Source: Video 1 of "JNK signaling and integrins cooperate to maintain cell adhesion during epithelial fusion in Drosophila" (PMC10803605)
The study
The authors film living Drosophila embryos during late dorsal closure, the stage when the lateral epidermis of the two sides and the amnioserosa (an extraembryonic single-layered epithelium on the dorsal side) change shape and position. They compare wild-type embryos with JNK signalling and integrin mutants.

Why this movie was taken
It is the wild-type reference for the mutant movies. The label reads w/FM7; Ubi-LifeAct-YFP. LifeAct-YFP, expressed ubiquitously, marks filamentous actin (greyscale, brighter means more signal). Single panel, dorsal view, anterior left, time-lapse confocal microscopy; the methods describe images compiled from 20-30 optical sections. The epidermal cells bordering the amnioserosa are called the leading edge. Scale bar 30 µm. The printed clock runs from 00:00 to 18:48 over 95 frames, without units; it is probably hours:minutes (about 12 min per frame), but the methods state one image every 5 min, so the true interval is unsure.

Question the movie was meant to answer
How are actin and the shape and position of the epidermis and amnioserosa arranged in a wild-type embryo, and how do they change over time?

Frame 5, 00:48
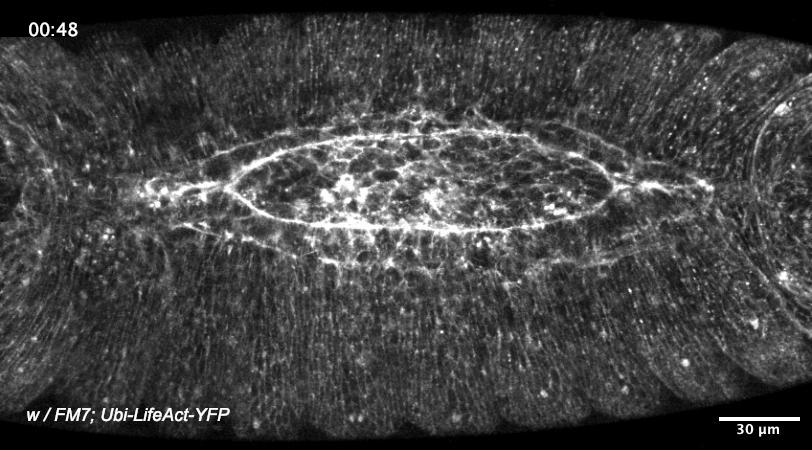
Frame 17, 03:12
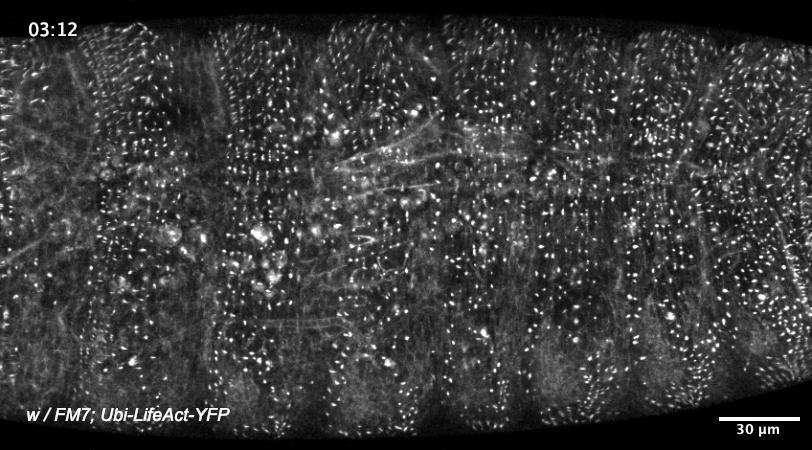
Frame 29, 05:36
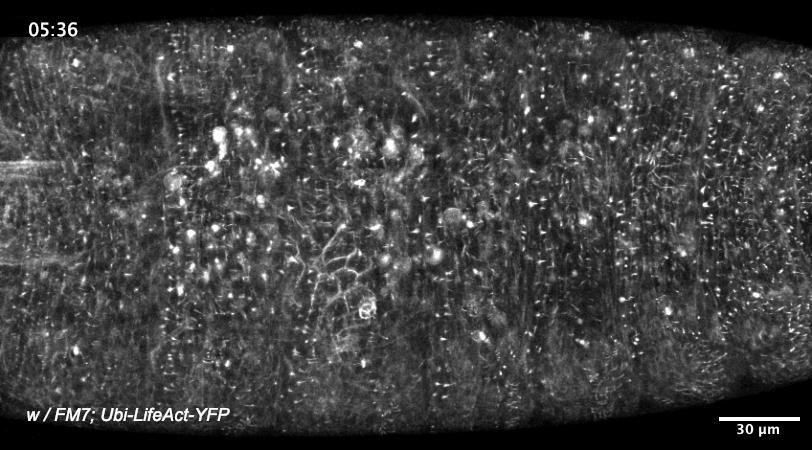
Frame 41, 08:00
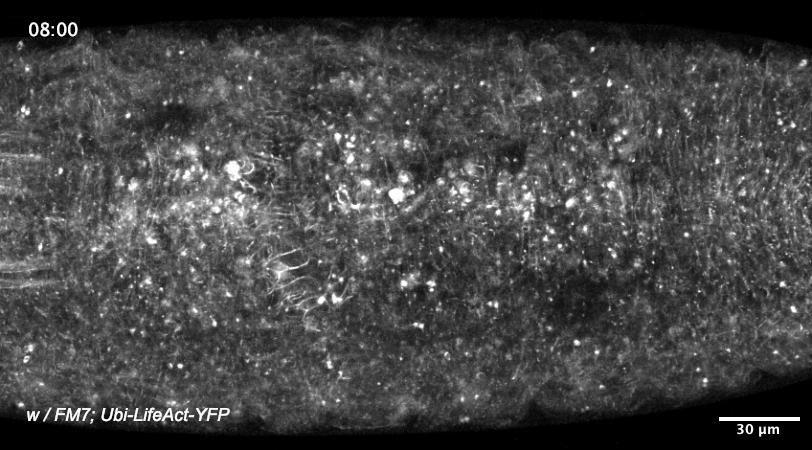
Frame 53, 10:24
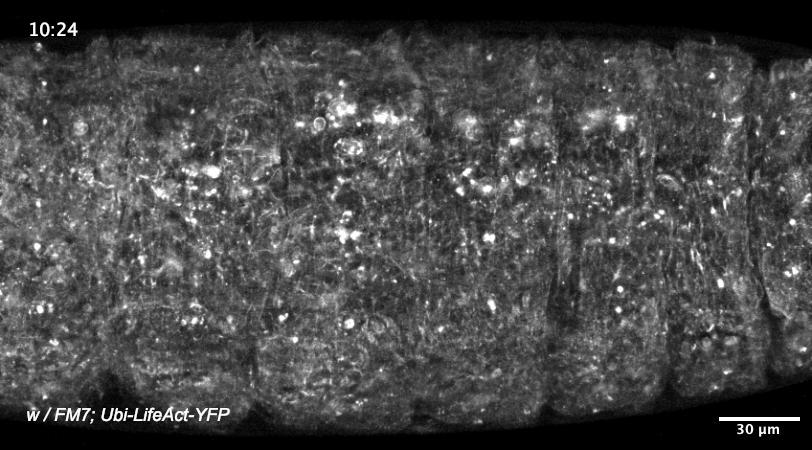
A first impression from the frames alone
A local actin mesh seems to grow from isolated curly strands and keeps roughly the same place. The notes date the polygonal network from about 05:00 and call it gut surface moving into view. The close-ups at 03:12 and 03:36 already show a small group of short, curved LifeAct strands near where the mesh later lies, with longer isolated wavy strands at 04:12-05:12. Polygons follow at 05:36-07:24, then arcs and loops at 08:24, then fragments by 09:36. Strand, polygon, arc, fragment in one spot could mean local assembly and remodelling of an actin lattice, for example in visceral muscle or a gut chamber wall, rather than only a finished sheet shifting in depth. Why the patch is small and one-sided is unexplained. The link between the early strands and the later mesh rests on position only.

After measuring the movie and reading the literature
Actin mesh beneath skin, probably gut wall
In one wild-type fly embryo a honeycomb-like actin mesh appears under the skin, mostly to one side, after the back has closed; a similar mesh lies on an exposed internal lobe in one mutant embryo, so it is probably gut wall, but the film cannot tell whether it is built there or moves into view.

What could not be tested comes first: there are no z-slices, no tissue marker and no second wild-type LifeAct movie of this age, and the one test of continuity came out negative. What follows is one wild-type and one mutant embryo.

After the epidermal sheets meet, the wild-type embryo shows short curved strands beneath the skin at frames 16-19, a branched net from 26, polygons at 29-40, loops to 48 and fragments after. Long-strand length in the patch beats all three control boxes in 20 of 23 frames from 26 to 48, but only 3 of 14 before and 3 of 12 after. The mesh is real in this embryo. The early strands rest on viewing: they exceed background only at frames 13, 16 and 17, when the box also touches the leading edge.

The sequence read into it is weaker. Consecutive-frame correlation is 0.17 over 22 steps, no better than twelve frames apart (0.15) or a mesh-free box (0.20), while epidermis gives 0.63. The tissue either moves greatly between frames or is rebuilt; the film cannot say. The onset is irregular, and fainter mesh crosses the midline at 39-45, so the patch is not strictly one-sided.

The useful comparison is the mys1 integrin mutant, where internal organs are extruded. A similar net lies on a bare rounded lobe beside dying amnioserosa cells. There a template holds in 17 of 19 steps, and strand length rises from 81-144 to 167-281 um. Against this, the lobe moves and grows into a fixed box, earlier frames also read high, the measured openings are smaller than in the wild type (4.9 against 7.9 um), and the tissue is deranged. So a gut-wall origin in the wild type is likely but inferred, and assembly stays possible. It was seen in 1 of 5 other movies; hep1 shows a different lattice, and the Moesin and KTR movies are weak negatives.

Known gut development would explain timing and position: the midgut lies 20-60 um deep, folds and coils, its cells mature at stages 16-17, and muscle forms an orthogonal net over it. Polygons favour cell outlines, untested.

The paper's Figure 1A ends at closure, and its nearest remark is ectopic actin bundles in mys1. Nothing read reports the mesh. Most likely this is an ordinary gut lobe seen through the skin. z-resolved imaging showing strands joining at constant depth would change that.

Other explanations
1. De novo local assembly in place (about 25% as main cause): for, sparse strands precede polygons; against, no traceable joints, non-monotonic onset, depth unknown.
2. A ready mesh rising into the projection (within the leading 60%): for, epidermal dots fade over the same frames (by eye) and the midgut lies 20-60 um deep; against, nothing decisive. z data are absent.
3. Which gut layer: visceral muscle is an orthogonal net; the mostly polygonal mesh looks more like cell outlines, and ladder-like parts in frames 39-45 could be muscle. Regional cell types such as interstitial or copper-cell precursors are possible. Not separable without markers.
4. Internalised amnioserosa remnant (about 10%): Figure 1A shows internalised amnioserosa at closure; in mys1 the round dying amnioserosa cells are separate from the net.
5. Trachea, fat body or epidermis (about 12%): epidermis should match between frames at this interval, as in the early control; fat body cannot be excluded.
6. Imaging artefact (<3%): excess over control boxes in 20 of 23 frames, and a similar net in a second embryo.

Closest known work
Nearest: PMC9275821 (opened by keyword), live light-sheet imaging of midgut folding at stages 15-16: organ 20-60 um deep, four chambers, coiling, endoderm cell shape change and intercalation. Same likely organ and period; the passages read do not show a LifeAct mesh seen through dorsal skin. Left as new: only this view, with tissue unproven.
PMC10803605 (source): gut extrusion and ectopic actin bundles in mys1; wild-type mesh not mentioned.
PMC10508689 (opened by keyword): orthogonal visceral muscle net, LifeAct-GFP in longitudinal precursors; a gut-wall lattice, but orthogonal.
PMC9281564 (opened by keyword): midgut cells become columnar and build junctions and brush border at stages 16-17; could strengthen actin outlines.
PMC11977022 (opened by keyword): middle midgut constriction; no mesh in passages read.
Searches: checks.

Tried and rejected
Ridge-skeleton count: dominated by epidermal dots, unclear early excess. Low-threshold line filter: unspecific and its printout was lost; its plot showed only a modest late excess. The 98th-percentile threshold was chosen afterwards, as one setting, so the 20 of 23 count depends on it. Equal mesh size in the two embryos: rejected (7.9 against 4.9 um). Smooth growth curve: rejected. True frame interval: unresolved (labels step 12 min, Methods say 5 min).

